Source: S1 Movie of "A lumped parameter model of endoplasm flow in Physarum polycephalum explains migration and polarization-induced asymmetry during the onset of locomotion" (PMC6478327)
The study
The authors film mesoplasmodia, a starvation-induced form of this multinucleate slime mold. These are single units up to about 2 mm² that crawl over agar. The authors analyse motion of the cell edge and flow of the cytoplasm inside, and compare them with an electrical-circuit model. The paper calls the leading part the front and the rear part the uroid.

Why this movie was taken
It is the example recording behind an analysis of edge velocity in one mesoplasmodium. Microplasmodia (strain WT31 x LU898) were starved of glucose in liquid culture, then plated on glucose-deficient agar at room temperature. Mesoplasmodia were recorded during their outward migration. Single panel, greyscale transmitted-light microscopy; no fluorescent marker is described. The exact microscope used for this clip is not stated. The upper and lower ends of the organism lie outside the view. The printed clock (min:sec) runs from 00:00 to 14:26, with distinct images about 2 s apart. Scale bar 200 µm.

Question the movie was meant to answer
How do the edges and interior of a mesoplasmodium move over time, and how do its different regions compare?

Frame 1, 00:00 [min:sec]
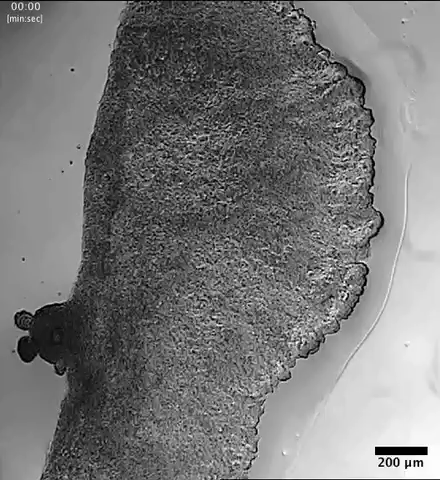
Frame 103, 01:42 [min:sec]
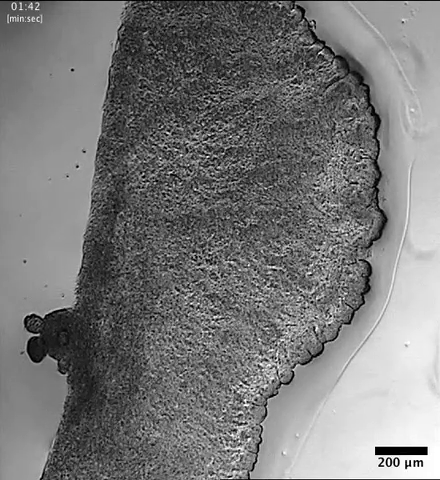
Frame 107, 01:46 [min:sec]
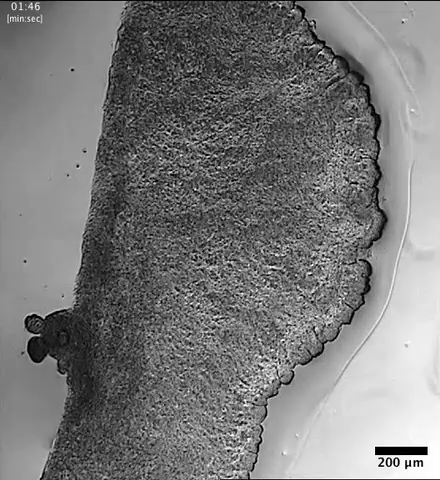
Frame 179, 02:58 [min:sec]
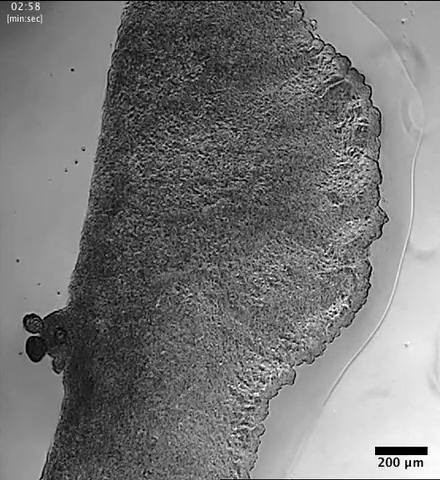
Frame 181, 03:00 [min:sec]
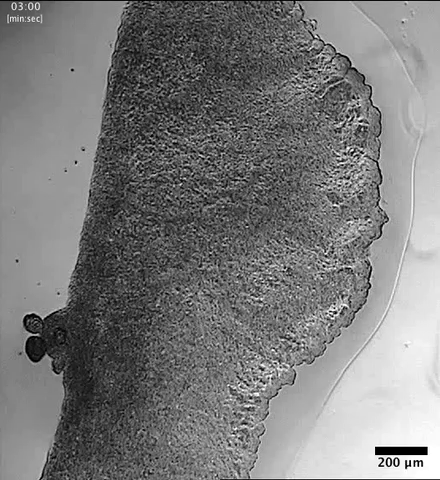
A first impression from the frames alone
A deformation wave climbs sideways along the uroid while the front acts in phase. Turning points of the rear margin appear first below the mass, then beside it, then higher (about 00:22, 00:40, 00:56; later 03:28, 03:44, 04:10), and again in later strokes. Speed is roughly 20-30 µm/s. With a 70 s beat that implies a wavelength of about 1.4-2.1 mm, comparable with the whole cell. The wave runs across the direction of crawling, so it is not simply a rear-to-front peristaltic wave. Front regions differ by no more than about ten seconds. The edge wave is visible; a contraction wave in the cortex is inference.

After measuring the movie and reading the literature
Slime mold's rear edge ripples sideways
As one giant slime-mold cell crawls, a ripple runs sideways along its rear edge on each beat while its front edge surges almost as one unit, about once every two rear beats; the authors already plotted this.

The crawling Physarum cell pulls in its rear margin about every 68 s. The first reader saw these strokes start below the attached mass and climb sideways while the front moved as a unit. Two tests cannot be made here: no force or calcium signal tells active contraction from passive bulging, and the ends are out of view, so a rotating wave stays possible.

I traced both edges in all 434 kept frames. The background is static and two detectors agree above the mass. Of 23 strokes followed from below the mass to y=150, 23 ran upward in order, taking 36-58 s, median 44 s, over about 1 mm. That is about 23 µm/s; phase fits give 17-23 µm/s and a wavelength of 1.15-1.6 mm. The reader's timings were accurate and the speed slightly high.

Three results narrow the claim. Below the mass the phase gets later downward, so the wave spreads both ways from an early site just under the mass. Higher up, order weakens: 17 of 18, then 12 of 14 strokes, with low coherence and broken stripes. And the front is nearly but not perfectly in step: 52 of 60 timings within 6 s, six off by 10-16 s.

The best reading is a phase wave of the uroid's contraction rhythm in this one cell. Its cause is untested.

The source paper already has it. The text contrasts an even front with lateral uroid waves, Fig 4D marks them in another cell, and Fig 5 plots this cell, tilted stripes included. S1 Text, S2 Text and S1 Table add nothing on contour waves. New here are only direction, speed and early site. A side finding: Fig 5's front pulses match mine, six of six, at half the time, so its axis disagrees twofold with the movie clock, the text and Fig 7B.

I also asked whether the sideways spread cancels the fast beat in the rear's total stroke, leaving the slow one to drive the front. Over all measured rows the fast-to-slow power ratio drops from 5 to about 1. But the cleanest stretch loses only two thirds of it, and nothing in the second half; the lower margin hardly cancels; and at least two of eight rear-average peaks have no front pulse. The rear average tracks the front no better than the best single row. Cancellation is at most a contributor, and I rate it low.

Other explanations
1. Passive bulging as endoplasm is pushed sideways. For: the interior is fluid and connected. Against: about 20 µm/s needs a slow, soft margin, which is possible. Untested: 0.25.
2. Oblique trace of a rotating or whole-cell wave. For: both ends hidden, interior phase patchy. Against: the phase also gets later downward below the mass, and the front is in step. Needs a whole-contour view: 0.2, overlapping with the main explanation.
3. The attached mass acts as obstacle or pacemaker. For: the phase jumps across it and the early site is next to it. Against: the mass moves out of step with its flanks. One mass in one cell, so cause cannot be assigned: 0.2.
4. Drift, tracking or brightness artefact. Against: static background, two agreeing detectors and the authors' own chart. Under 0.03.

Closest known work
Nearest, opened: PMC6478327 (source). Same cell, same chart, and lateral uroid waves named in the text. Left as new: only direction, speed, wavelength and early site in this one cell.
PMC6688797 (passages opened): model of Physarum microplasmodia; cites spiral, standing and travelling waves in droplets and peristaltic or amphistaltic motion. Differs: front-rear axis, one dimension.
PMC8782570 (passages opened): contraction modes in a network and a single tube, whose superposition gives standing or travelling waves that set flow. Differs: tubes, not the rear margin of a crawling cell.
PMC4057197: abstract only. PMC4424669 (Lewis 2015): could not be opened. The source's reference 14 on lateral and standing waves in microplasmodia: not read.

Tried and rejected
A threshold tracker failed below the mass because of uneven light; replaced. The first front tracker lost the edge late on; redone. One call crashed. Interior brightness phase at 68 s was too patchy to show or rule out a rotating wave. Broadband correlation lags above y=100 have the opposite sign with low coherence; probably phase wrapping, so no claim is made there. Cancellation as the main cause of the slow front: weakened by the half-movie, sub-stretch and pulse-matching tests. Stage drift rejected. Searches for period-two or interference accounts in Physarum found none; weak evidence.

